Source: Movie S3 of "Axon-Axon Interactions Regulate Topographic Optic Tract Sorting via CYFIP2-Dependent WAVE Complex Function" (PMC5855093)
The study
The authors ask how retinal ganglion cell axons from dorsal and ventral retina become sorted in the optic tract, and test what the protein CYFIP2 does in this, using zebrafish and Xenopus embryos.

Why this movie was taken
Pieces of dorsal and ventral retina from Xenopus laevis embryos were cultured together on laminin, and growth cones were filmed as they met another axon's shaft. The embryos had been injected with a morpholino to lower CYFIP2. Phase optics, no fluorescent signal shown; 30 s per frame. Left panel: homotypic encounter (both axons from the same retinal region). Right panel: heterotypic encounter (one dorsal, one ventral axon). Which axon is dorsal or ventral is not stated. Each panel has its own clock; the right one reads about 49 min in the last frame, and the left appears to be back at its start, so the panels may play one after the other (unsure). No control is shown. The scale bar labels are hard to read, probably 5 µm.

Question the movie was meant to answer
How do growth cones with lowered CYFIP2, and their filopodia, behave when they meet an axon of the same or of the other type?

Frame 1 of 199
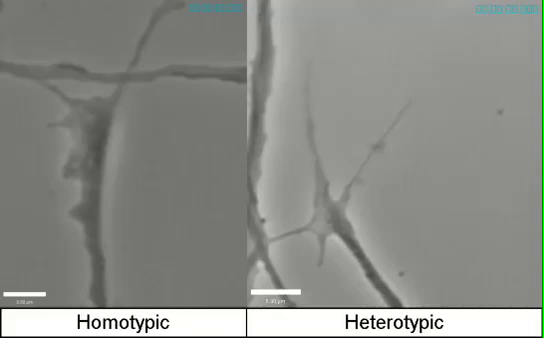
Retinal ganglion cell growth cones steer by extending filopodia, bundles of actin filaments that probe the laminin and neighbouring axons, while adhesion and actin flow decide whether a contact pulls the growth cone along or is let go. In the optic tract, dorsal and ventral axons end up sorted, so growth cones probably read contact with their own type differently from contact with the other. CYFIP2 could link contact to response: in other work it belongs to the WAVE complex, through which Rac drives Arp2/3 to build branched actin, and it also binds FMRP, which represses translation. Here its level has been lowered by morpholino, and with no control shown, this movie alone cannot say what the loss changes.

Both encounters have already begun. The homotypic growth cone is up against the other axon's shaft: one long process crosses the shaft and reaches beyond it, a finer one reaches it to one side, and short protrusions stud one flank of the growth cone. The heterotypic growth cone touches its neighbour mainly through one straight side filopodium, perhaps under tension, while two long filopodia probe open laminin ahead and a thin lamella spreads between their bases. These cells therefore still make filopodia and some lamella. Whether the contacts hold, guide or release is not yet known.

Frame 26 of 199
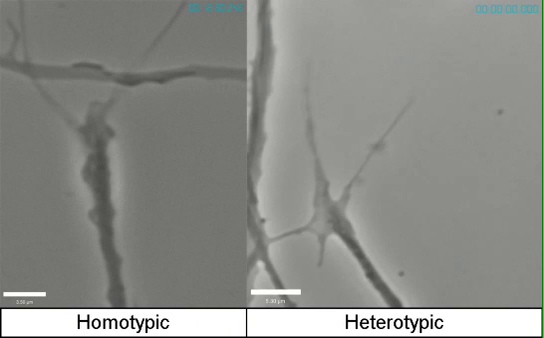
The homotypic growth cone holds on to the other axon through its filopodia while its body narrows and its thick core draws back by roughly 1–2 µm. The broad process crossing the shaft thins within about 2 min and ends as a straight strand, and the side filopodium becomes longer and straighter, reaching the shaft. New fine processes rise beyond the shaft there, probably that filopodium continuing across, although the other axon could have made them. The flank protrusions shrink into rounded lobes. The growth cone's front also probes the shaft directly: a fine tip filopodium reaches it at about 3 min and again at about 5.5 min, and both times is drawn back within about a minute, leaving a small, changing lobe that does not spread along the shaft. Some contacts therefore last and others are given up at once.

Straight strands and a receding body suggest tension: actomyosin contraction pulling against adhesions that still hold, with little lamella to fill the gap. Weak Arp2/3-driven protrusion after CYFIP2 loss would fit, but ordinary pausing at a contact would too.

The heterotypic panel is still held at time zero, so its unchanged contact says nothing about stability.

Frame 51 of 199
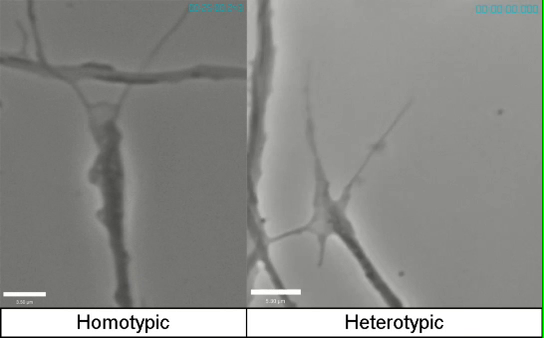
The homotypic growth cone still neither lets go nor moves on, and it now visibly pulls on the axon it touches. At about 19–20 min the shaft's edge is drawn out toward the growth cone along the straight filopodium as a dark, bent strand, and by 20.5 min it has sprung back; a small peak then forms at the side contact. Actin flow and myosin contraction probably load these adhesions until the shaft gives or the grip slips, although a ruffle on the filopodium could add to the dark strand.

Two filopodia keep the growth cone attached throughout, while its thick front draws back a little further. The small lobe at its tip gives way from about 22.5 min to a thin veil slung at times between the filopodia. The veil's inward-curved edge looks more like membrane stretched between two taut anchors than lamella pushing forward.

The side filopodium now meets the shaft closer to the growth cone and seems to run along it before continuing beyond, which strengthens the guess that the process there is its own extension. It has probably zippered onto the shaft, or tension has slid its attachment. The flank lobes swell and shrink without net growth, so actin turnover continues.

The heterotypic panel remains held at time zero.

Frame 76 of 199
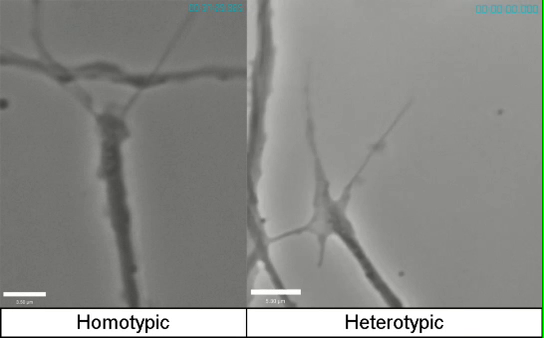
The homotypic growth cone is still caught at the contact and keeps pulling on the axon it touches, in bursts. Over about 12 min both filopodia keep their hold, and the neighbour's shaft is repeatedly kinked toward the growth cone at the straight filopodium, at about 26.5, 32 and 35.5 min, each time relaxing within about a minute or two; near 37 min a kink forms at the side contact instead. Repeated load and release supports the tension guess, although the shaft's own movement could add to the kinks. The 32 min kink runs down the filopodium as a dark thickening that reaches its base by 33 min, probably membrane or cargo carried back by actin flow.

The growth cone body stops drawing back, and its dark core refills the front by roughly 2 µm before 37.5 min, so pull and anchorage may be roughly balanced. The stretched veil gives way to small lobes and a spike that lasts about 2 min at the tip, while the flank lobes persist and then mostly flatten, leaving a slimmer body. Protrusion therefore continues but never consolidates into advance along or across the shaft. Weak branched-actin assembly could explain this, but so could a normal stall.

The heterotypic panel is still held at time zero.

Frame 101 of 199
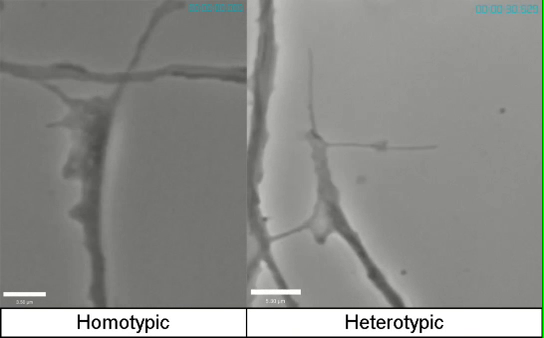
The homotypic growth cone ends its recording, at about 49 min, still tethered to the other axon. Both filopodia hold to the last. A thickening travels from the side contact back to the growth cone between about 37 and 38.5 min, at roughly 3 µm per minute, a speed that fits retrograde actin flow. From about 40 min the dark, thick core draws back by roughly 2–3 µm, with fluctuations, while a pale lamella between the filopodia re-forms and broadens ahead of it. Actin-based protrusion thus continues without microtubules and organelles filling in behind, although a late focus shift may exaggerate the contrast. The body neither crosses the shaft nor turns along it. The broad, studded growth cone now shown is its starting state again, so it is not a recovery.

The heterotypic clock finally runs, and within its first 30 s the growth cone pushes its front several micrometres along one leading filopodium. The other filopodium's base is carried forward with it, swinging the filopodium outward about a small swelling that stays in place. That suggests a stiff actin bundle pivoting on a laminin adhesion, though the swelling's nature is a guess. The lamella between the bases has collapsed into a slim trunk, and the rear spike has shortened to a stub. The side filopodium keeps its contact, so touching the other axon has not yet stopped this front's rapid remodelling.

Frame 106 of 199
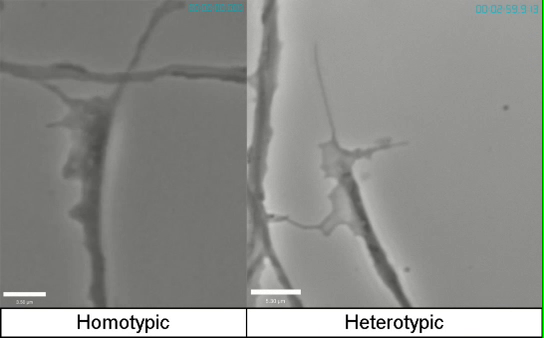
The heterotypic growth cone trades its brief push forward for spreading: its tip draws back by roughly 2–3 µm by 1.5 min, then lamella fans out at the front and along the flank facing the other axon by 3 min. The dark, thick axon core meanwhile advances into the formerly pale trunk, probably as microtubules and organelles fill it. So lowered CYFIP2 has not abolished lamella here, although residual protein could explain that.

The contact on the shaft moves forward by about 2 µm within 2 min, then stays put, but the strand holding it changes. At 2.5 min it runs straight from the shaft to the forward corner of the flank lamella, while the rear corner carries only a short free spike; by 3 min it bends through that rear corner and has a thickened end at the shaft. One strand may have switched corners, or a second may have joined. The rear corner hardly moves, so the bend probably marks an adhesion to laminin rather than slack.

The leading side filopodium swings, then loses much of its outer length, while its swelling stays fixed, strengthening the adhesion guess. A spike toward the other axon lasts under a minute.

The homotypic panel is held at its start.

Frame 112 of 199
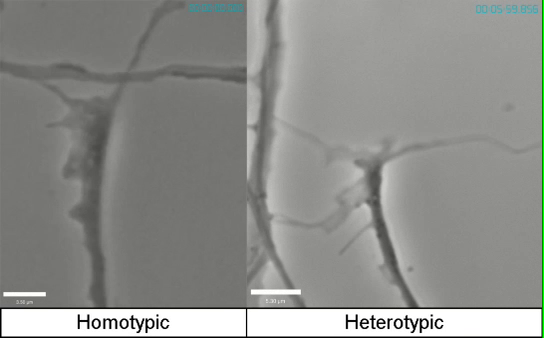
The heterotypic growth cone pulls its body away from the other axon while its filopodia hold on and reach back. Between about 4 and 6 min the trunk shifts roughly 2–3 µm toward the base of the side filopodium pointing away from that axon, near the fixed swelling. The laminin adhesion guessed there could be an anchor for this pull.

That filopodium grows steadily, at several micrometres per minute, until it passes out of view, while the forward one shortens, beads and is gone by 4.5 min.

The first contact keeps its place on the shaft, and the bend in its filopodium stays over the same spot although the trunk moves away, as an adhesion to laminin would. The flank lamella between the bend and the trunk is drawn into thin, perforated strands, probably stretched or lifted off the laminin, since they blur beside a sharp trunk. New front filopodia approach the other axon, withdraw, then reach the shaft at a second site by 6 min, and a spike sprouts from the trunk. Probing therefore continues, but the body does not follow it.

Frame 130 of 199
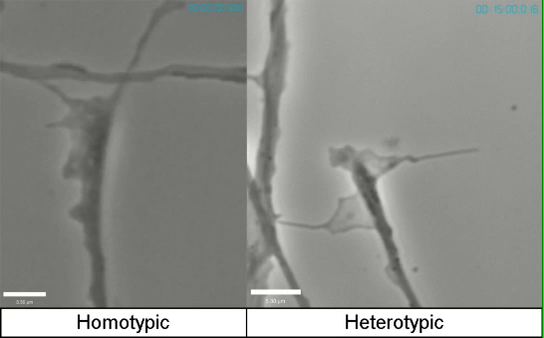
The heterotypic growth cone now separates its two contact sites in fate: the older one is kept, though its strand changes, while the newer one is released by about 14.5 min. The newer filopodium spent several minutes on the shaft, its meeting point shifting back and forth and its length straightening and kinking. It then lets go and is drawn back within 30 s, leaving a blunt front lobe. That suggests weaker adhesion there; its dynamics say nothing yet about dorsal–ventral recognition.

At the older site, between 7.5 and 8.5 min, a straight strand links the shaft to the upper corner of the flank web, while the formerly bent filopodium ends freely, short of the shaft. By 9 min the bent strand reaches the site again, and by 10.5 min the two have merged from the shaft inward, probably zippering by adhesion. A straight, direct strand suggests tension, so the bend probably comes from a laminin adhesion that pulls the path aside.

After about 7.5 min the front of the trunk swings roughly 2 µm back toward the other axon and mostly stays there. Pull through the contacts is plausible, as is weakened pull from the opposite filopodium, which shortens early. The torn flank strands become one smooth, concave web, so membrane remodelling persists despite lowered CYFIP2. There is still no growth along the shaft.

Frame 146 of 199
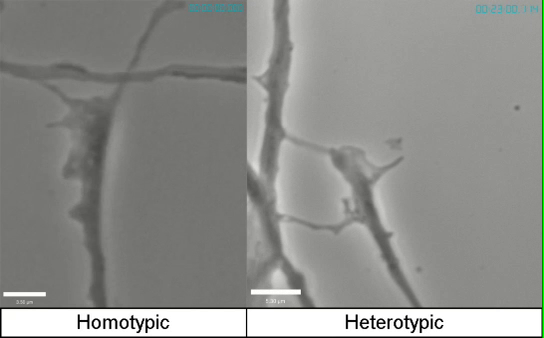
The heterotypic growth cone loses its far-side hold and sends new filopodia to the other axon. The opposite filopodium shrinks to a stub by 15.5 min, re-extends by 16.5 min with a sharp bend about 2 µm from the swelling, and by 17 min is a stub again, with a transient broad lamella. The stub's tip then stays where the bend was, which suggests a laminin adhesion at that point rather than at the swelling itself.

A filopodium from the flank web reaches the shaft by 19.5 min and is drawn back to a ragged stub by 21.5 min. A long one from the front reaches the shaft by 20.5 min. Its meeting point moves about 9 µm along the shaft toward the growth cone, nearly all by 22 min, as the filopodium roughly halves in length. If this is one filopodium, it is probably sliding while its actin is drawn back; release and re-attachment could look similar. A small peak in the shaft there at 23 min suggests pull.

The oldest contact still holds, though its web has shrunk to a kinked strand. Contacts thus range from brief to lasting, yet the body neither crosses nor follows the shaft.

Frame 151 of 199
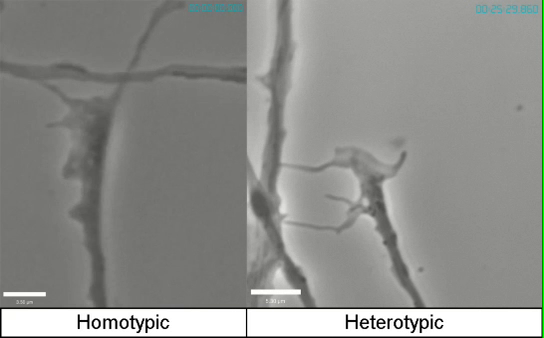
The heterotypic growth cone keeps both tethers to the other axon, but the front one slackens at times as its front spreads. By 23.5 min the front filopodium's meeting point moves another 3 µm or so along the shaft in the same direction, to roughly its closest crossing, and then changes little. This favours sliding under tension, though re-attachment remains possible. The filopodium later alternates between straight and bent, which suggests that pull falls once sliding ends.

The dark core of the trunk now ends about 2 µm further back, and a pale lamella broadens between the front contact and the far-side stub. Microtubules and organelles have probably withdrawn while actin-based protrusion continues, although a focus change may add to the paleness.

Several front filopodia last under a minute, and the flank stub twice sends a filopodium toward the shaft that falls short. The oldest contact still holds, its bend unmoved. With CYFIP2 lowered, this cell still makes lamella and filopodia, but neither moves its body onto the axon.

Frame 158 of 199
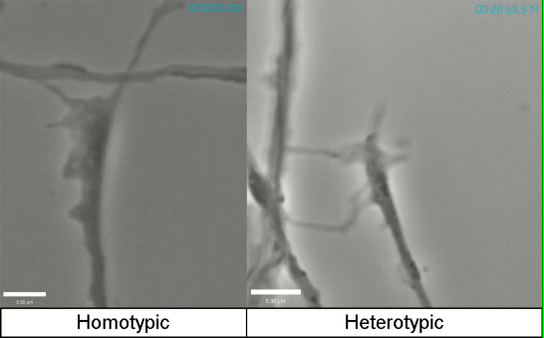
The heterotypic growth cone refills its front straight ahead, roughly parallel to the other axon, rather than along either tether. A filopodium appears at the tip by 26 min and lengthens, and by 28 min the dark trunk core has moved some 3–4 µm into the once-pale lamella toward its base, while the lamella narrows. Microtubules and organelles probably re-enter along that direction, so their earlier withdrawal was temporary, although focus shifts exaggerate the contrast. The filopodium then shortens, leaving little net advance.

The flank filopodium extends toward the axon by 26 min, bends forward against the front web 30 s later, and is back to a stub by 27.5 min, without a visible new contact with the shaft.

The front contact's meeting point shifts roughly 1.5 µm back along the shaft, with fluctuations, and its filopodium alternately straightens and kinks. Adhesion there therefore looks mobile under varying tension. The older contact stays put, still bent. The homotypic panel remains held.

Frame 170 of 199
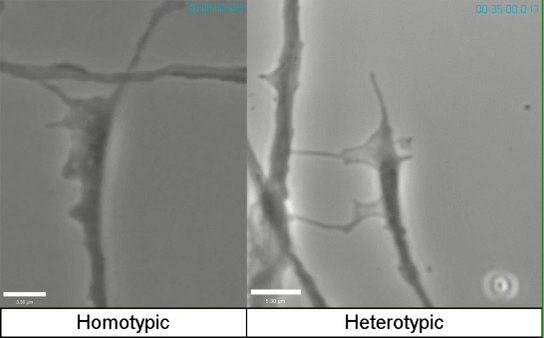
The heterotypic growth cone again puts its protrusive effort into its own front while both tethers hold. The dark trunk core draws back about 2.5 µm by 30 min and stays back even once focus sharpens, so the earlier refilling by microtubules and organelles did not last. A pale lamella persists ahead of it. From its tip a short filopodium changes shape for minutes, then lengthens by roughly 3–4 µm between 34 and 35 min, probably by fast actin polymerization, pointing mostly parallel to the other axon.

Between about 32 and 34 min the trunk shifts about 1 µm away from the axon as the front tether straightens, which suggests renewed tension. Both meeting points on the shaft barely move, so the front contact is steadier than before.

The fixed swelling remains apart from the far-side stub, as it already was by about 15 min, so it is either membrane left adhering to the laminin or simply debris there. A thin web with one short spike persists along the older tether. The homotypic panel remains held.

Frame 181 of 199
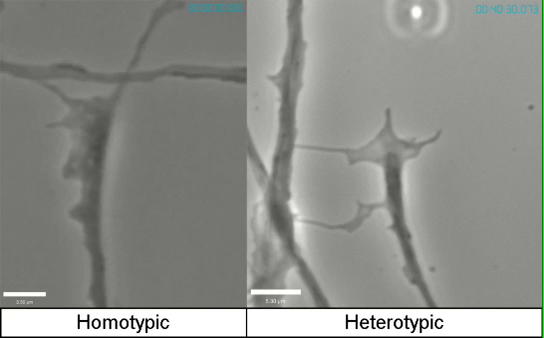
The heterotypic growth cone turns its protrusion away from the other axon while keeping both tethers. Its tip filopodium loses most of its length between 35 and 36 min. A far-side stub then grows into a straight filopodium of about 7 µm by 38.5 min, most of it within a minute, probably by fast actin polymerization. The filopodium halves in length by 39.5 min, but lamella spreads around its base and reaches the old swelling by 40.5 min, perhaps re-engaging membrane left on the laminin. The front thus broadens between opposing holds without advancing.

The older tether keeps its place on the shaft but switches its strand, as it did at about 8 min. At 37 min a straight strand links the shaft to the web's other corner, while the bent one ends freely; 30 s later the bent path is back. One strand switching corners seems likelier than full retraction and regrowth, though a second brief filopodium is possible. The bend returns to the same spot, as expected if it is held by laminin. By 40.5 min the web has narrowed to a thin neck on the trunk, so the cell may be withdrawing membrane there while adhesion holds.

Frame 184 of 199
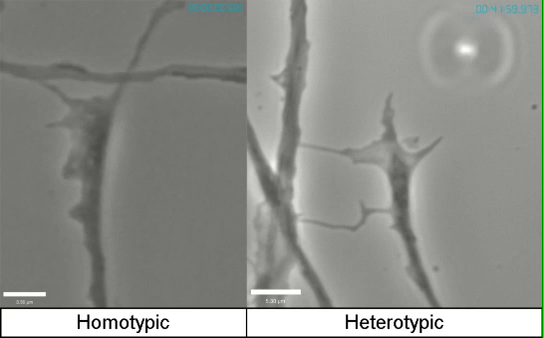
The heterotypic growth cone shifts protrusion back to its forward tip while both tethers hold. By 42 min the tip filopodium has gained roughly 1.5 µm, and in the last 30 s its base thickens into a dark, ruffled sleeve, probably actin-rich membrane building up around the bundle. This is how a filopodium could become a new leading edge, but the trunk core has not clearly followed.

On the far side, lamella draws away from the old swelling by 41.5 min and leaves it isolated, so the re-engagement I suggested was brief at most. The filopodium there straightens, perhaps under tension.

The older tether keeps its place on the shaft as its web thins to a narrow kinked strand with a short spike. Adhesion thus outlasts the membrane behind it. Near that contact, a dark thickening moves about 3 µm along the crossing axon, probably transported material or another growth cone, without visibly dislodging the tether. The homotypic panel remains held.

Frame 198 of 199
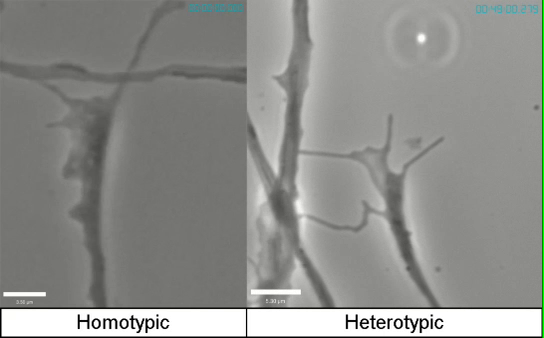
The heterotypic growth cone ends its recording by drawing back while its filopodia stay anchored. The ruffled sleeve sinks into the tip filopodium's base by 43 min and is gone by 44.5 min, leaving a thin filopodium about 1.5 µm further back, so it did not become the new leading edge I suggested. From about 45 min the front lamella hollows into a narrow, concave ribbon and the dark trunk core recedes roughly 2 µm. Retrograde actin flow and contraction probably outpace protrusion. The far-side filopodium straightens and lengthens from its base while its tip barely moves, suggesting a laminin adhesion there that resists this pull.

The front tether stays straight, its meeting point slipping about 0.5 µm back along the shaft. The older tether stays kinked; its site on the shaft has lasted, though the strand holding it has switched more than once. Its bend has kept within about 0.5 µm of one spot since 3 min while the trunk moved, so this tether is probably fixed to the laminin as well as to the axon.

Both cells thus finish tethered without their bodies following or crossing the shaft. Lowered CYFIP2 leaves filopodial adhesion possible, but single cells without controls cannot show whether contact discrimination is lost.

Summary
Growth cones use filopodia to attach to a neighbouring axon. Actin flow and myosin contraction probably then pull on those attachments, while lamella and microtubules must fill in behind for the growth cone to advance. Here, with CYFIP2 lowered, attachment and protrusion continued but advance largely failed.

The homotypic growth cone (0 to about 49 min) started broad, with a process already across the shaft. By 12 min that process had thinned to a strand and the body had narrowed. From about 19 min the shaft was repeatedly kinked toward the growth cone and released, and two filopodia held to the end while the dark core drew back behind a pale lamella.

The heterotypic growth cone pushed forward within 30 s, then fanned out lamella by 3 min. It shifted away from the axon at 4–6 min, then partly back after 7.5 min. One contact was released by 14.5 min; a later front contact formed by 20.5 min and slid about 12 µm along the shaft by 23.5 min. The trunk core advanced and withdrew repeatedly, and from 45 min the front receded with two tethers still attached.

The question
With lowered CYFIP2, both growth cones kept lasting filopodial contact with the axon they met, and neither body followed or crossed the shaft. The homotypic cell held two tethers, under apparent tension, while its body stalled (frames 1–99). The heterotypic cell mixed brief contacts with durable ones and kept probing and spreading lamella (frames 101–198; release by frame 129, two tethers in frames 170 and 198).

In a companion movie of the study, with no knockdown stated, one homotypic growth cone crossed the shaft and another joined it, while one heterotypic growth cone touched and then retracted. A review of this work reports that knockdown reduces homotypic fasciculation and increases stalling and retraction after contact (PMC7404203), which both cells here fit. The movie still answers only partly: with one cell per condition and no matched control it cannot show that CYFIP2 loss causes these stalls, or whether discrimination between axon types is lost.

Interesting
The older heterotypic tether seems to have two adhesions. Its bend stayed within about 0.5 µm of one spot from 3 min to the end while the trunk moved, and at about 2.5, 8 and 37 min a straight strand to the same shaft site replaced or joined the bent one. Adhesion to laminin at the bend, with strands that zip and unzip, would explain this; axon shafts in other cultures zip according to adhesion and tension (PMC5478281). The fixed bend is clear, the exchange of strands fairly likely. Labelling filopodial membrane and paxillin, and imaging faster, would test it. Such a laminin hold could limit how far contact with the axon steers the body.

A swelling beside the far-side filopodium stayed in place as filaments swung and retracted, and stood apart from them by about 15 min. It could be membrane left at a laminin adhesion, but debris is as likely. A membrane label would tell.

The trunk core moved in and out of the front while lamella persisted, in both cells, so failure to advance may lie in microtubule engorgement rather than protrusion. This is tentative, because focus changed. Imaging EB3 and actin in control, morphant and CYFIP2-rescued growth cones would test it.

